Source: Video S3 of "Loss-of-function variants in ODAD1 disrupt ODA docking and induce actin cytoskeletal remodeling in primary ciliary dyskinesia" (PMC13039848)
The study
The authors study people with primary ciliary dyskinesia (PCD), an inherited disorder of motile cilia, who carry variants in ODAD1, a gene encoding a component of the complex that docks outer dynein arms on the ciliary axoneme. They examine patient nasal cells, cultured airway epithelia and organoids.

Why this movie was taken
It belongs to a set of recordings of freshly collected nasal cells, one from a healthy control and the others from individual patients. This one is patient PCD-2, homozygous for the ODAD1 variant c.705_706insGCAG. The cells were brushed from the nose, suspended in M199 medium, settled in a glass-bottom dish and filmed within 3 h at 37 °C. Such samples are mixed and can contain mucus and debris. Single panel, label-free differential interference contrast (grey), no fluorescent marker and no drug. The printed label gives 60x magnification. Recording was at 255 frames per second according to the methods; the file has 168 frames, but whether every recorded frame was kept is not stated. No clock or scale bar.

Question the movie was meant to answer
Do the cilia on this patient's nasal cells move, and if so, with what pattern and how fast?

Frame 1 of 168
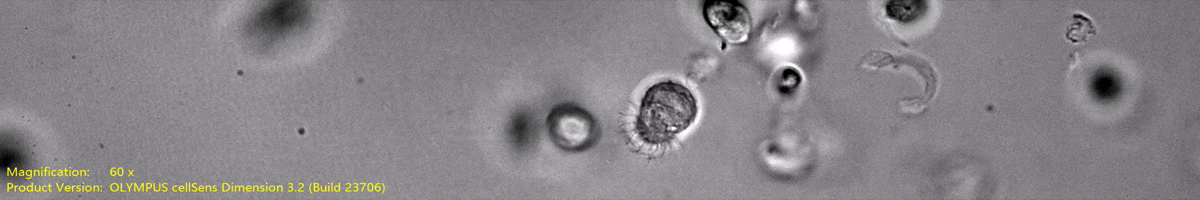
The system is a nasal ciliated cell brushed out of its epithelium, and the question is whether its cilia still have a working motor. Each motile cilium is built on a 9+2 axoneme, in which dynein arms slide neighbouring microtubule doublets and the sliding is converted into bending. Outer arms supply much of the power and set the beat frequency, while inner arms mainly shape the bend. ODAD1 belongs to the complex that anchors outer arms to the doublets. The patient's homozygous four-base insertion should shift the reading frame, so outer arms are probably missing or sparse; in other ODAD1-deficient patients, most cilia are immotile or barely twitch.

Here one rounded, granular cell in focus carries a fringe of separate, fine cilia on one side, presumably its former apical surface. This patient can therefore still build and extend cilia, as expected from a docking defect, which spares ciliogenesis. The neighbours are other shed cells, ragged fragments and bodies out of the focal plane, none with a clear ciliary fringe.

One frame cannot separate stillness from beating. At 255 frames per second, if no frames were dropped, the movie lasts about 0.66 s, enough for several strokes at the roughly 10 Hz or more typical of healthy nasal cilia near 37 °C.

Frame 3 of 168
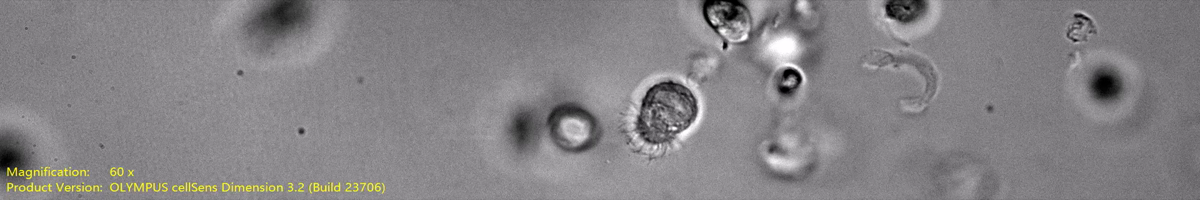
The ciliated cell shows no resolvable stroke over these two frame steps: its separate cilia keep essentially the same positions and curvature, and the cell body does not rock. If no frames were dropped, this is only about 8 ms, less than a tenth of a 10 Hz beat cycle. A healthy cilium in its fast effective stroke could sweep a visible arc in that time, but one in the slower recovery stroke or a pause between strokes might look nearly still. The stillness therefore fits outer arms failing to dock, but does not yet establish immotility or exclude a slow, small-amplitude twitch driven by remaining inner arms.

The blurred body beside the neighbouring round cell changes shading slightly. It lies too far out of focus to show whether it bears cilia, and such a small change could be drift or image noise, so it is not evidence of beating.

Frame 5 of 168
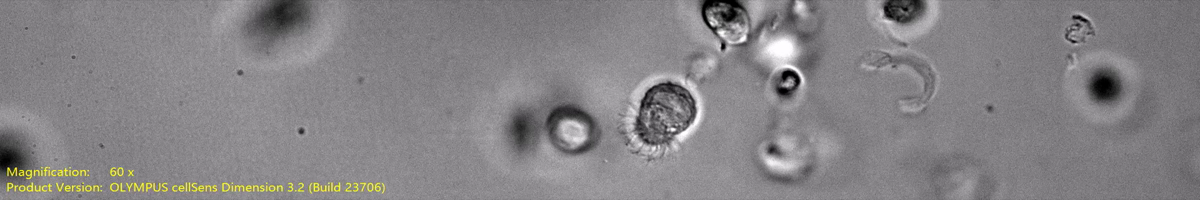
The cilia still produce no resolvable bend: along the fringe of the ciliated cell, each shaft keeps its spacing and curvature relative to the cell surface. The cell, its shed neighbours and the curved fragment all shift by about 2% of a cell diameter, and they do so in step, reversing the slight sideways shift seen between the first and third frames. A shared reversal is best read as the specimen being shaken, because cilia driving their own cell would rock or turn it independently of objects that lack a fringe.

Without dropped frames, the stillness now spans about 16 ms, roughly one-sixth of a 10 Hz cycle. Healthy cilia on one cell beat with small phase offsets, so part of an active fringe would probably have moved visibly by now. The absence of any such motion modestly strengthens the case for too few docked outer arms to power a normal beat, but a slow or intermittent twitch from inner arms remains possible.

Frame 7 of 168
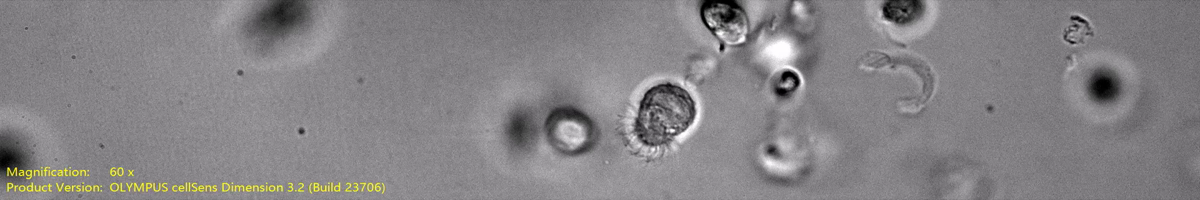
The ciliated cell still delivers no resolvable stroke: its cilia keep their curvature and separation through both new frames, and the body does not rock against the nearby round cell. The cell and its shed neighbours, which show no fringe, again shift together by a tiny amount, so this looks like passive drift or stage movement rather than ciliary propulsion.

If no frames were dropped, the observation now covers about 24 ms, roughly a quarter of a 10 Hz cycle. In healthy airway cilia, that is close to the time an effective stroke takes, so a vigorously beating fringe should have shown some arc by now. The stillness is what one would expect if too few outer arms are docked to drive normal doublet sliding, though the movie does not show the arms themselves. Loss of viability after brushing could also stop cilia, and a slow or rare twitch would need a longer stretch to detect.

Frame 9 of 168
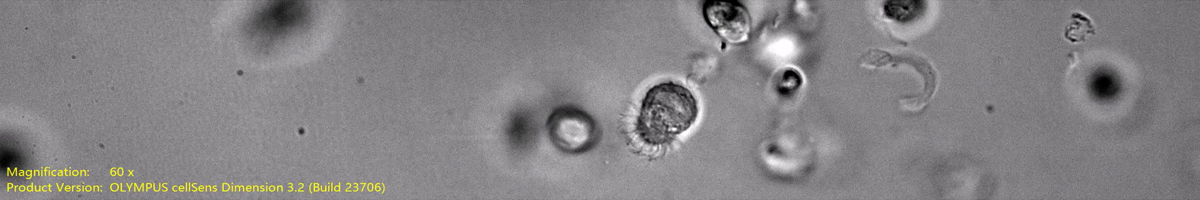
The ciliated cell again completes no resolvable stroke: its cilia keep their spacing and curvature along the apical fringe. What does move is the whole specimen. The cell, the round cell beside it, the large shed cell and the curved fragment now swing back together, completing one shared to-and-fro in about eight frames, or near 30 Hz if none were dropped. The swing is a few per cent of a cell diameter. Cells without a fringe share it in step, so vibration of the dish or medium is its probable source; it carries the cilia along without bending them and must not be counted as a beat.

Without dropped frames, the stillness now spans about 32 ms, roughly a third of a 10 Hz cycle. In healthy epithelium, neighbouring cilia are at different points in their cycle, so at least some should have visibly changed shape by now. The fringe's uniform stillness adds a little weight to the idea that, with outer arms probably undocked, the remaining inner arms do not bend the shafts visibly. A slow or intermittent twitch, or motility lost after brushing, still cannot be excluded.

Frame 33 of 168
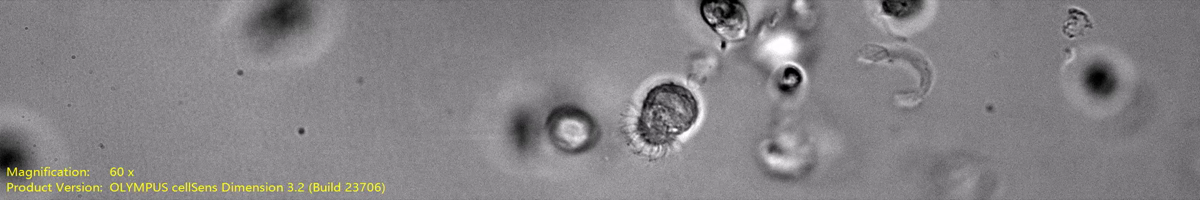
The ciliated cell still delivers no resolvable stroke, and the observation now covers about one full 10 Hz cycle: roughly 125 ms from the first frame if none were dropped. Along the apical fringe the cilia keep their spacing and curvature in every frame, with no bend travelling from base to tip. A healthy fringe should have swept out and back by now, so a normal-frequency, normal-amplitude beat is very unlikely in this cell. That fits too few docked outer arms, with the remaining inner arms unable to produce visible bending. A slower or rare twitch, or motility lost after brushing, remains possible.

Two passive motions are superimposed. The shared vibration continues at near 30 Hz and still moves cells with and without cilia in step. Beneath it, the curved fragment, the ragged shed cell and the defocused body near it have drifted together by about a tenth of the ciliated cell's diameter, while the ciliated cell has moved much less. A slow flow past cells that are settled or tethered explains the drift, with no active fringe seen driving it.

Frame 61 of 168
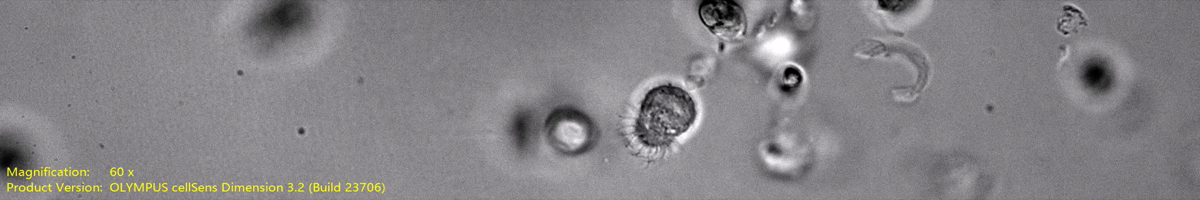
The ciliated cell still shows no working beat: its fringe has the same spacing and curvature as before, and no bend travels along the shafts in any frame of this stretch. If no frames were dropped, about 235 ms have passed since the start, more than two cycles at 10 Hz and about one at 4–5 Hz. A sustained slow beat with visible amplitude is therefore also becoming unlikely. A movement too small to resolve, or along the line of sight, could still be missed. The separate, well-formed shafts suggest assembled axonemes with too little dynein force, probably because outer arms are undocked, but loss of viability remains an alternative.

The shed bodies drift by different amounts and in different directions: the curved fragment, ragged cell and defocused body move on together, while the ciliated cell, its round neighbour and the large cell beyond its non-ciliated side shift only slightly and another way. A tiny particle about one cilium length outside the fringe jitters around the same place. Flow is therefore uneven across the field, and none is evident where working cilia should be pumping. The shared vibration has weakened.

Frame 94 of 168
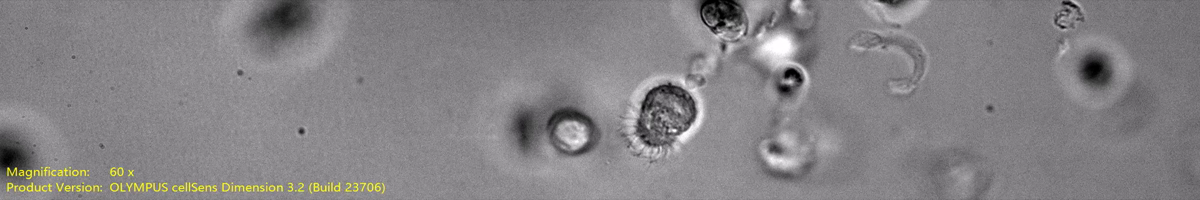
The ciliated cell turns slightly but still does not beat. Its body and fringe rotate together by nearly 2° over this stretch, slowly and without rhythm, and the cilia keep their spacing and curvature relative to the body in every frame. Cilia that were bending would shift against the cell surface, so this is a rigid, passive turn, probably from weak flow, thermal motion or a pull from attached material. If no frames were dropped, about 365 ms have now passed, more than three cycles at 10 Hz and about one at 3 Hz. This makes even a sustained slow beat of visible amplitude unlikely, though a movement too small to resolve could still be missed.

Cells without a visible fringe keep drifting. The ragged shed cell, the defocused body beside it and the curved fragment have shifted roughly the same way, while the round cell near the fringe stays in place relative to the ciliated cell. The residual vibration is small. Undocked outer arms remain the likely reason for the stillness, but this cell's viability is untested.

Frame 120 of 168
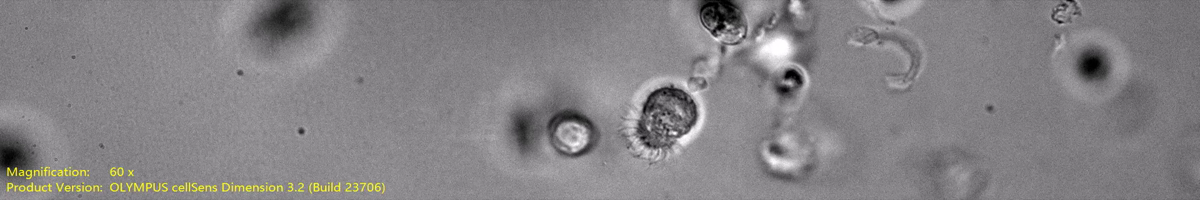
The ciliated cell turns back by about 2°, again carrying its fringe as one rigid piece, and still shows no working beat. The cilia keep the spacing and curvature they had relative to the body, and no bend travels along the shafts in any frame of this stretch. A slow turn one way and then back, with no cilium moving against the surface, is what a loosely held cell would do in weak currents; it is not a stroke. If no frames were dropped, about 465 ms have now passed, more than four cycles at 10 Hz and about one at 2 Hz. A sustained beat of visible size is thus unlikely down to roughly that frequency, though a rarer or sub-resolution twitch is not excluded.

The ragged shed cell, the defocused body beside it and the curved fragment drift further together. They lie far from the fringe and move steadily, so a weak current probably carries them. The stillness fits inner arms alone failing to bend shafts that probably lack docked outer arms, but one motionless cell of untested viability cannot separate that from damage during brushing.

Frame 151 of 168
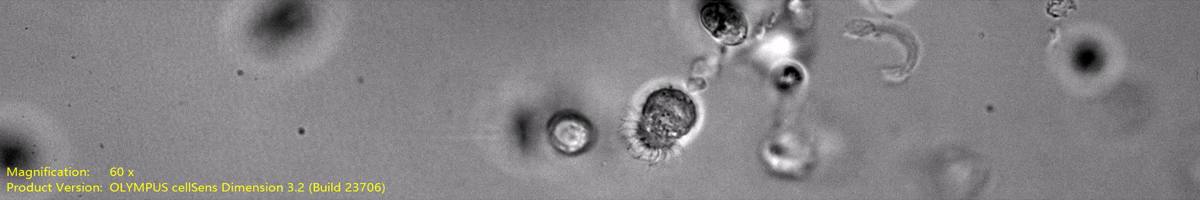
The ciliated cell still produces no visible beat. Its cilia keep the same spacing and curvature relative to the body in every frame of this stretch. The cell itself wavers by a degree or so, but body and fringe turn together, and the shared vibration near 30 Hz has strengthened again, moving cells with and without cilia in step. If no frames were dropped, nearly 590 ms have passed, almost six cycles at 10 Hz. This makes the case for a fringe without effective strokes firmer, but adds nothing new about mechanism: undocked outer arms remain the probable cause, with lost viability and slower or sub-resolution movement still open.

Far from the fringe, the ragged shed cell, the defocused body and the curved fragment drift on in roughly the same direction, as expected of passive carriage in a weak current. Apart from the shared vibration their progress is steady.

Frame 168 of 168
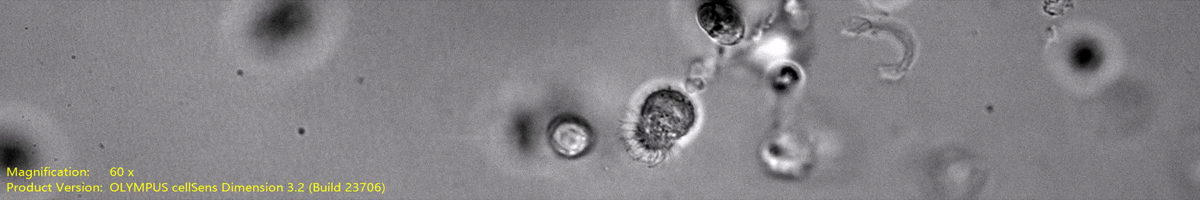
The ciliated cell ends the movie without a visible beat. It again turns by about 1° as a rigid whole, and the shared vibration continues, but its cilia keep their spacing and curvature relative to the body, with no travelling bend. If no frames were dropped, the record spans about 655 ms, more than six cycles at 10 Hz but only one at 1.5 Hz, so slower or rarer movements remain untested.

The fluid beside the fringe shows no sign of pumping: a tiny particle about one cilium length outside it jitters and ends close to where it began, consistent with Brownian motion. On the opposite side, far from the fringe, another particle drifts the same way as the curved fragment, so a weak current passes there.

For this patient, the one clear fringe has cilia but no detectable stroke, so no beat frequency can be assigned. Undocked outer arms, leaving inner arms unable to bend the shafts, probably explain it, but one cell of unknown viability cannot prove this; more of the patient's cells and a viability test would help.

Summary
Motile cilia bend when dynein arms slide axonemal doublets; outer arms, docked by a complex containing ODAD1, supply much of the power. This patient's homozygous four-base insertion should shift the reading frame, so docked outer arms are probably missing or sparse. At frame 1, a rounded nasal cell carries a fringe of fine cilia, showing that this cell could build them. By frame 33 (about 125 ms, if no frames were dropped), about one 10 Hz cycle had passed without a visible stroke, and none followed by frame 168 (about 655 ms). The motion that does occur is passive. Cells with and without a fringe share a vibration near 30 Hz. The ciliated cell also turns by up to about 2.5° and back (roughly frames 55 to 115), its fringe turning rigidly with it. Far from the fringe, shed bodies drift by up to two-thirds of a cell diameter. The kymograph crosses one of these, not the fringe.

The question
The movie answers largely for this one cell. Across all 168 frames its cilia do not move measurably against the cell body, so they have no stroke pattern and no beat frequency. A 10 Hz swing of the tips by about one-twentieth of a cilium length would have been detectable. The authors' control nasal cells beat visibly, one fringe at about 6 Hz if recorded at 255 frames per second; healthy brushed cilia elsewhere average about 14 Hz at 37 °C, steady for at least 3 h [PMC10527713]. The result agrees with reports of mostly immotile cilia in ODAD1 deficiency [PMC8835943]. However, one patient with two ODAD1 splice variants kept a beat of about 0.8 Hz [PMC10651219], too slow for this record to exclude. In the authors' cultured epithelium with the same insertion, I found no beat rhythm, whereas their control culture beat at about 9 Hz (same frame-rate assumption). That makes brushing damage a less likely sole cause, but this cell's viability is untested, and the movie shows neither the dynein arms nor the cause of the stillness.

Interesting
A tiny particle about one cilium length outside the fringe stays near its place from frame 1 to 168, while a particle on the far side drifts with the curved fragment at about one cell diameter per second. No pumping is evident beside the fringe; moderately sure, because it is one particle that also moves through focus. Tracer beads at several depths would map the flow.

Small bodies seem to form a chain between the ciliated cell and the large shed cell beyond its non-ciliated side, clear from about frame 61. A mucus strand or membrane remnant could tether the cells, consistent with slow turns that reverse; low confidence, since overlap at different depths could look similar. Mucin and membrane staining with a focal stack would test this.

The ciliated cell is rounded rather than columnar, yet keeps its fringe. It probably rounded after losing its neighbours, or may be injured; the rounding is clear, its cause is not. A viability dye, followed by ATP reactivation of permeabilised cilia, would help separate energy loss from a motor defect.

